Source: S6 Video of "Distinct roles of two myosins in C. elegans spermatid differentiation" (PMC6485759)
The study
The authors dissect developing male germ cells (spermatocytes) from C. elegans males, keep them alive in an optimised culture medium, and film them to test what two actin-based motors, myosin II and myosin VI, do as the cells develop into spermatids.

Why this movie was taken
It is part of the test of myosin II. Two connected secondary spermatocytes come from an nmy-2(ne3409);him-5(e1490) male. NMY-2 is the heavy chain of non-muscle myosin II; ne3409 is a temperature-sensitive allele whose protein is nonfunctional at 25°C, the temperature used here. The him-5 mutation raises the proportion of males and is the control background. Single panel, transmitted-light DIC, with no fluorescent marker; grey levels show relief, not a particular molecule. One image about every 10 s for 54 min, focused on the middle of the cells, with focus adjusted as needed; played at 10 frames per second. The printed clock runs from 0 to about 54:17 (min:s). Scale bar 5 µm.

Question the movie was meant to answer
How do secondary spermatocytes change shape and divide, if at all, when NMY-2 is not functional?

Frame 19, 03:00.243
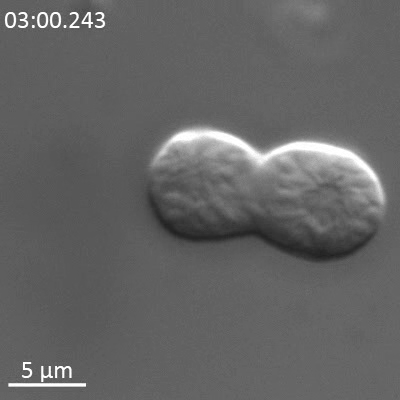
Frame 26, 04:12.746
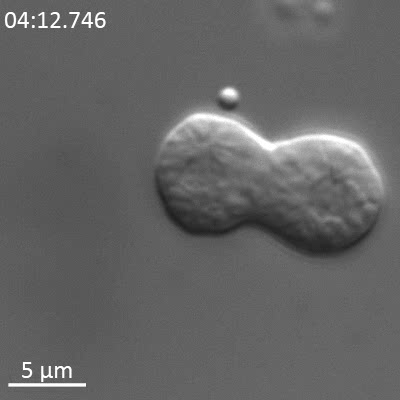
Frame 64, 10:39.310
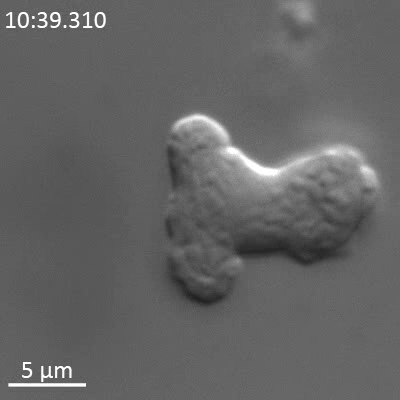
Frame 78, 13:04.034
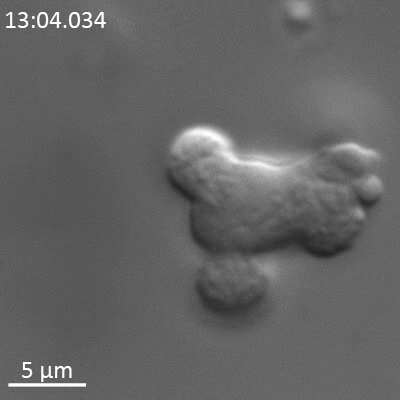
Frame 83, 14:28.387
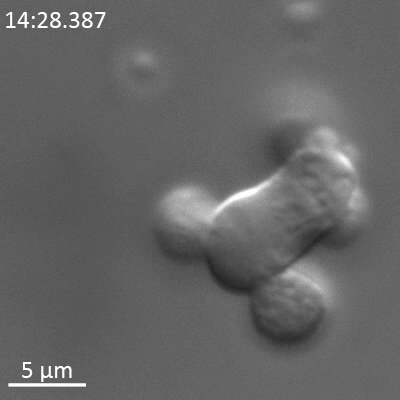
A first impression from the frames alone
Buds form directly at the cell ends, with no equatorial meiosis II furrow first. The frames show the left cell lengthening and narrowing at the bases of two polar lobes, while its middle stays broad and then clears to become residual body. In the control pair described in the notes, deep equatorial pinching comes first. This suggests that the equatorial furrow and the bud-base constriction are separable modules, and that the second finds its position without the first. The position cue could be the edge of the organelle mass or the spindle poles. This is the movie's central result and the study probably reports it. How a bud base is placed without a furrow remains open.

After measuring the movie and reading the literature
Without myosin II, sperm bud without midline pinching
When myosin II is disabled, worm sperm-forming cells skip the usual pinch across their middle and push sperm buds out of their ends, which is what the source paper made this movie to show.

What could not be tested comes first. There is no 3D view, no tubulin marker and no measured 25 C control movie, so an out-of-plane furrow is not excluded and the cue that places the bud is unknown. Figs 3 and 4, which also hold mutant data, were read only as text and legends.

A C. elegans secondary spermatocyte normally pinches at its midpoint at meiosis II. That shallow furrow widens into a residual body, and new constrictions cut the spermatids off. Do cells lacking myosin II skip the first step?

In all 3 mutant cells that can be scored cleanly, of 6 looked at in three movies, they do. One was measured. The left cell of S6 stretches from about 9 to 13 um and necks off a lobe at each pole. At 12.2 um its midpoint indentation is about 0 um, against about 0.6 um in one him-5 control cell of similar length, which later reaches 1.3-1.7 um. Some values go the other way: brief medians of 0.30-0.37 um early, and 0.28-0.69 um late. The late ones come after the buds overhang, with two bud-base notches around a bulge rather than one midpoint notch. The right sister is unclear.

Midpoint furrows come first in both furrow-competent movies. The S9 pair is joined narrowly yet buds the same way, which argues against the broad sister neck as the cause. In the spe-15 nmy-2 double mutant, chromosomes part but neither furrow nor buds form; the paper reports this block in 66.7% of 6 and 100% of 10 cells.

The best explanation is that the midpoint furrow needs myosin II while bud-base constriction does not and relies on myosin VI. SPE-15 foci appear in S9 at about 5-6 min, near the onset of shape change, and stay at the necks.

The paper says this outright. Its text reports budding without furrows and cites this video, Fig 2B appears to show this pair beside a 25 C control, and Fig 7A draws the model. A later review repeats it.

Only placement is left. A sharp mitochondrial boundary looks unnecessary, because mitochondria stay scattered as buds neck. A spindle-pole or chromosome cue fits the order of events in one movie, but that is inference. The finding is real, and it is the movie's published point.

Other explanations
1. A shallow furrow forms and regresses out of plane or on the unseen inner side (about 10%). For: single plane, 3 of 6 cells not scorable, early medians of 0.30-0.37 um in S6. Against: 3 of 3 scorable cells show none, and frames 44-62 are flat. 3D imaging is needed and was not available.
2. A 25 C effect or normal variant (about 3%). Against: him-5 at 25 C furrows first in Fig 2B.
3. The broad sister neck (incomplete meiosis I) prevents furrowing (about 5%). For: S6 and S11 have broad necks. Against: the S9 pair starts narrowly joined and its upper cell still buds without a midpoint furrow; one pair only.
4. Blebs of dying cells (about 1%). For: small lobes on the right sister. Against: four round spermatids with a smooth residual body, one released; S11 buds hold mitochondria, and chromatin was seen in three of the four.
5. Segmentation or refocus artefact (about 1%). For: leaked contours. Against: shapes are plain by eye, and the same measure finds the control furrow.

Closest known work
PMC6485759 (opened, the source and nearest paper): same movie, same observation, same two-motor conclusion. Left as new: nothing in the observation; only the unanswered placement question, which was not found addressed in the passages read.
PMC8021524 (opened at its C. elegans passages): review restating NMY-2 for incomplete cytokinesis and SPE-15 for budding; no placement data.
PMC11040104 (search listing only): biochemistry of the two C. elegans class VI myosins.
PMC9713428 (search listing only): lagging X chromatids orient organelle partitioning in Auanema; different question and species.
From memory, not found in search, a lead only: APC-arrested C. elegans spermatocytes that bud anucleate sperm.

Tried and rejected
The first notch pass gave unstable maxima where the left/right split cut the neck, and was replaced by the lobe-chord equatorial measure. It also gave left notches of about 0.7-0.9 um at relative height 0.38-0.44 (frames 66-70, and 0.70 at frame 64), consistent with the late values of a check. Automatic outlines for S9 and S11 mostly failed, and the S11 separations in a check included panel-edge spots; none are used. An early transient furrow was looked for in frames 20-46: no consistent one, but isolated medians of 0.30-0.37 um. The right sister's small lobes did not map to spermatids. Not run because no calls remain: equatorial measurement in the other mutant cells and in a 25 C control, and opening the remaining figures.

